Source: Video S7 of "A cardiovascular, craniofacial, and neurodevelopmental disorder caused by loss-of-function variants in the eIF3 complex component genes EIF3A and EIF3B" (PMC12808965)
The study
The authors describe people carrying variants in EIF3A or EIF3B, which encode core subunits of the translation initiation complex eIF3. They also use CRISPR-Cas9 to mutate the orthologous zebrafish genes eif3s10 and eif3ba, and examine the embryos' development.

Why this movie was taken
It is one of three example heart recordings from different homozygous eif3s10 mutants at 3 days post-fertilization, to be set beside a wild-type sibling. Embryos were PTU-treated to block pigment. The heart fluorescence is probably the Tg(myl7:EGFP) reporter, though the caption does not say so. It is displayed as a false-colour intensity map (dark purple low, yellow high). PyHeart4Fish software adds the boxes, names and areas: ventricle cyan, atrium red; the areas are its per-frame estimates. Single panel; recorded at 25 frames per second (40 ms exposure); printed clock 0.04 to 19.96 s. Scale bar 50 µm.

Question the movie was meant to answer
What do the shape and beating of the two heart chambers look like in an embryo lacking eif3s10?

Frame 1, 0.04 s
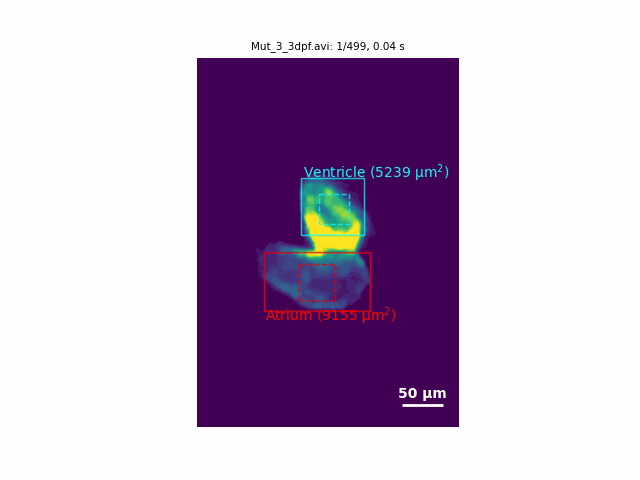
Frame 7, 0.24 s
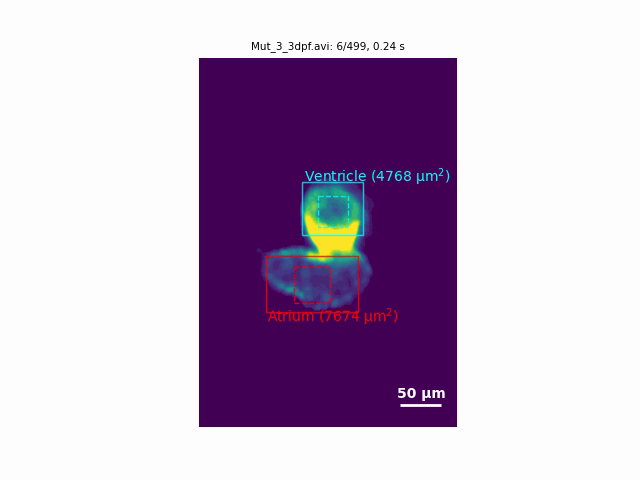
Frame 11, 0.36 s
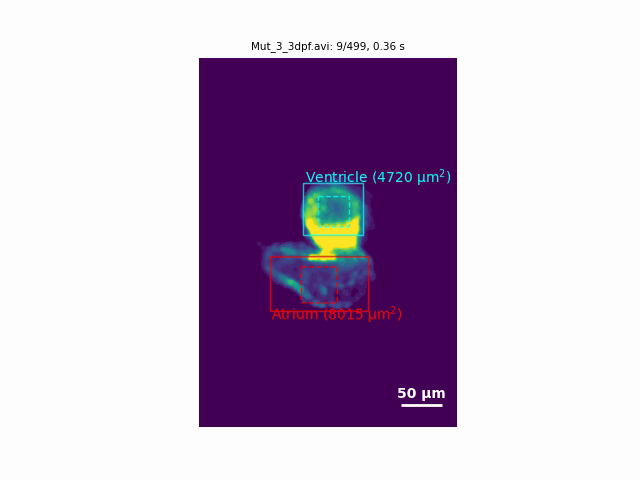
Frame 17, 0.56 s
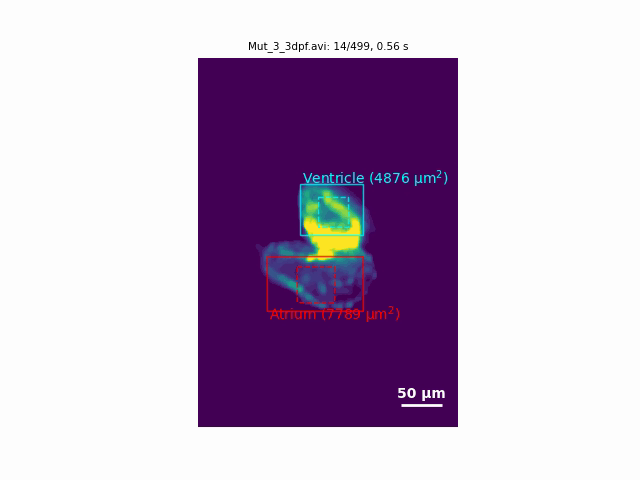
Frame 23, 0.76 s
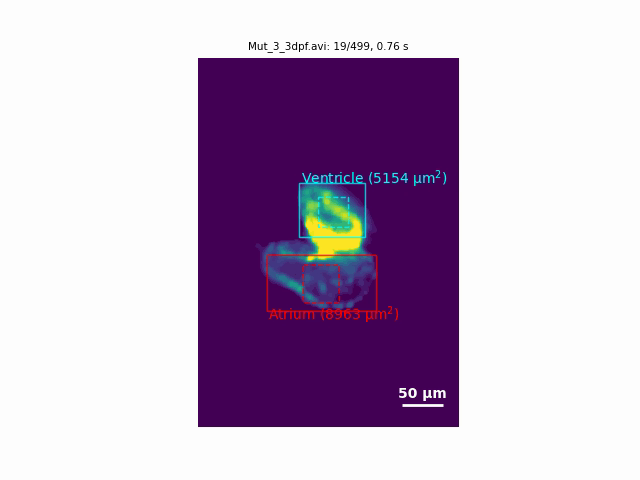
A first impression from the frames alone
The ventricle opens into a ring only after the atrial beat and lies folded between beats. Seen: in every cycle the ventricle spends its rest as an oblique band beside a narrow dim space. It becomes an upright ring around a dim centre only when the atrium is shortest. The kymograph shows this switch as an abrupt on/off block in every beat. Established: a ventricle with adequate venous return should also fill passively and stay distended in diastole. Inference: this small heart may be so underfilled that the ventricle holds an open lumen only after the atrial push and while its wall is tense. The fold could also be twisting seen in projection. The wild-type comparison has not settled whether a resting fold is specific to the mutant.

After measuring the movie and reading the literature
Ventricle's ring pose is probably contraction
In this small mutant fish heart the ventricle flips every beat from a folded resting shape to a round ring as the atrium finishes squeezing, and the timing fits a contracting ventricle better than one being opened by blood, although the movie cannot show the space inside.

What cannot be tested comes first: these movies carry no calcium, voltage, blood or depth signal, so neither contraction nor an open lumen is shown directly.

The two poses are real. The ventricle rests as an oblique band beside a dim strip and switches to an upright ring in 27 of 27 beats, within about one frame. The ring starts as atrial shortening ends, 0.152±0.022 s after it began, and lasts 8-9 frames while the rest interval carries most of the variation. That is the timing of an atrioventricular delay followed by a contraction.

Size gives partial support. The ventricle expands during the atrial kick, before the ring, in 24-26 of 26 beats. The late ring is smaller than the kick in 24-26 of 26 by box and silhouettes, though one ellipse measure gives only 7 of 26. Against rest the result is mixed: 26 of 26 smaller by box and 23-25 of 26 by two silhouettes, but 9 of 26 at the lowest level and 0-9 of 26 by ellipse. So I do not claim that the ring is smaller than rest, and a filled ventricle that tenses without ejecting remains possible.

The reader's premise that a well-filled ventricle stays distended before the atrial beat fails in both wild-type hearts: three frames before peak they had regained 0.02 and 0.01 of their range, below 0.25 in 46 of 46 and 42 of 42 beats. Wild-type cycles are short, which leaves little time for passive filling. Two other eif3s10 mutants regained 0.26 and 0.57, five frames before peak. Little refill before the kick therefore does not mark an underfilled mutant. One wild-type heart contracts to a round ring and turns angular before the kick; the other contracts to a mottled oval.

The sustained switch recurs in one eif3ba mutant, with a ring of 9-10 frames in 16 beats. There silhouettes are smaller than rest in 16 of 16, but the box is so in only 2-8 of 16. It was not seen in the two wild types or the two other eif3s10 mutants. Both hearts with the switch have very small ventricles; poor filling as the cause is untested. Twist in projection may contribute.

The paper reports small, weak, irregular hearts, and its Figure 4E traces include plateau-like ventricular beats, but not the poses. Chick work already describes a contraction phase independent of cycle length. What remains is a modest description of two hearts.

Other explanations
(1) First reader: the lumen opens only after the atrial push, under a tense wall, because the heart is underfilled. About 18%. FOR: ring follows the kick; dim centre; ring not clearly smaller than rest; a filled ventricle that tenses without ejecting would look like this, so 'tense wall' may be right and overlaps with the best explanation. AGAINST: expansion peaks before the ring, and the late ring is smaller than the kick by most measures. Its premise that a well-filled ventricle stays distended before the kick fails in these WT hearts: refill share three frames before peak is 0.02±0.02 (46/46 beats below 0.25, mmc6) and 0.01±0.02 (42/42, mmc10). Mutants refilled more, five frames before peak: Mut_2 0.26±0.06 (12/24 below 0.25), Mut_7 0.57±0.04 (0/21). Caveat: WT cycles are 0.42-0.46 s with almost no rest, and windows differ. Underfilling itself is untested. (2) Twist or tilt in projection, about 10%: a 30-degree rotation plus shift raises band-to-ring correlation from 0.66 to 0.82 (shift at edge of search). It may accompany contraction. (3) Artefact, about 2%: pose is in decoded pixels of every beat; drift is slow; saturation is confined to the neck.

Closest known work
Nearest: PMC7344498 (opened at matching passages), chick embryo review: passive and atrial-driven filling are separate, and isovolumic contraction time is independent of cycle length while filling time varies. Same: near-constant active phase, variable rest. Differs: chick, pressure-volume data, no fold or ring; it stresses passive filling in the early heart tube. PMC5679653 (opened at matching passages): light-sheet ventricles in WT, gata1a morphant and weak-atrium zebrafish; weak atrial contraction gives an underdeveloped ventricle; no fold/ring in passages read. PMC6826023 (opened): WT atrial and ventricular cycles mirror each other. PMC10126419 (opened): PyHeart4Fish software, no pose measure. PMC5132222 (search result only): small, weak tbx20 mutant heart. Left as new: only the two-pose appearance of the relaxed and contracted ventricle in two very small eIF3-mutant hearts.

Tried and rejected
First colour decode returned no output, redone. My earlier claim that the ring is smaller than rest was dropped after per-beat tests disagreed. Low-threshold per-frame areas are contaminated by label text. WT atrial boxes jump when the software loses part of the atrium, so unused. Band-to-cycle r=0.97 is largely built in by the steady ring duration. Blood flow not measurable. Searches 23, 28, 34, 37 found no folded resting embryonic ventricle, but match titles and abstracts only.

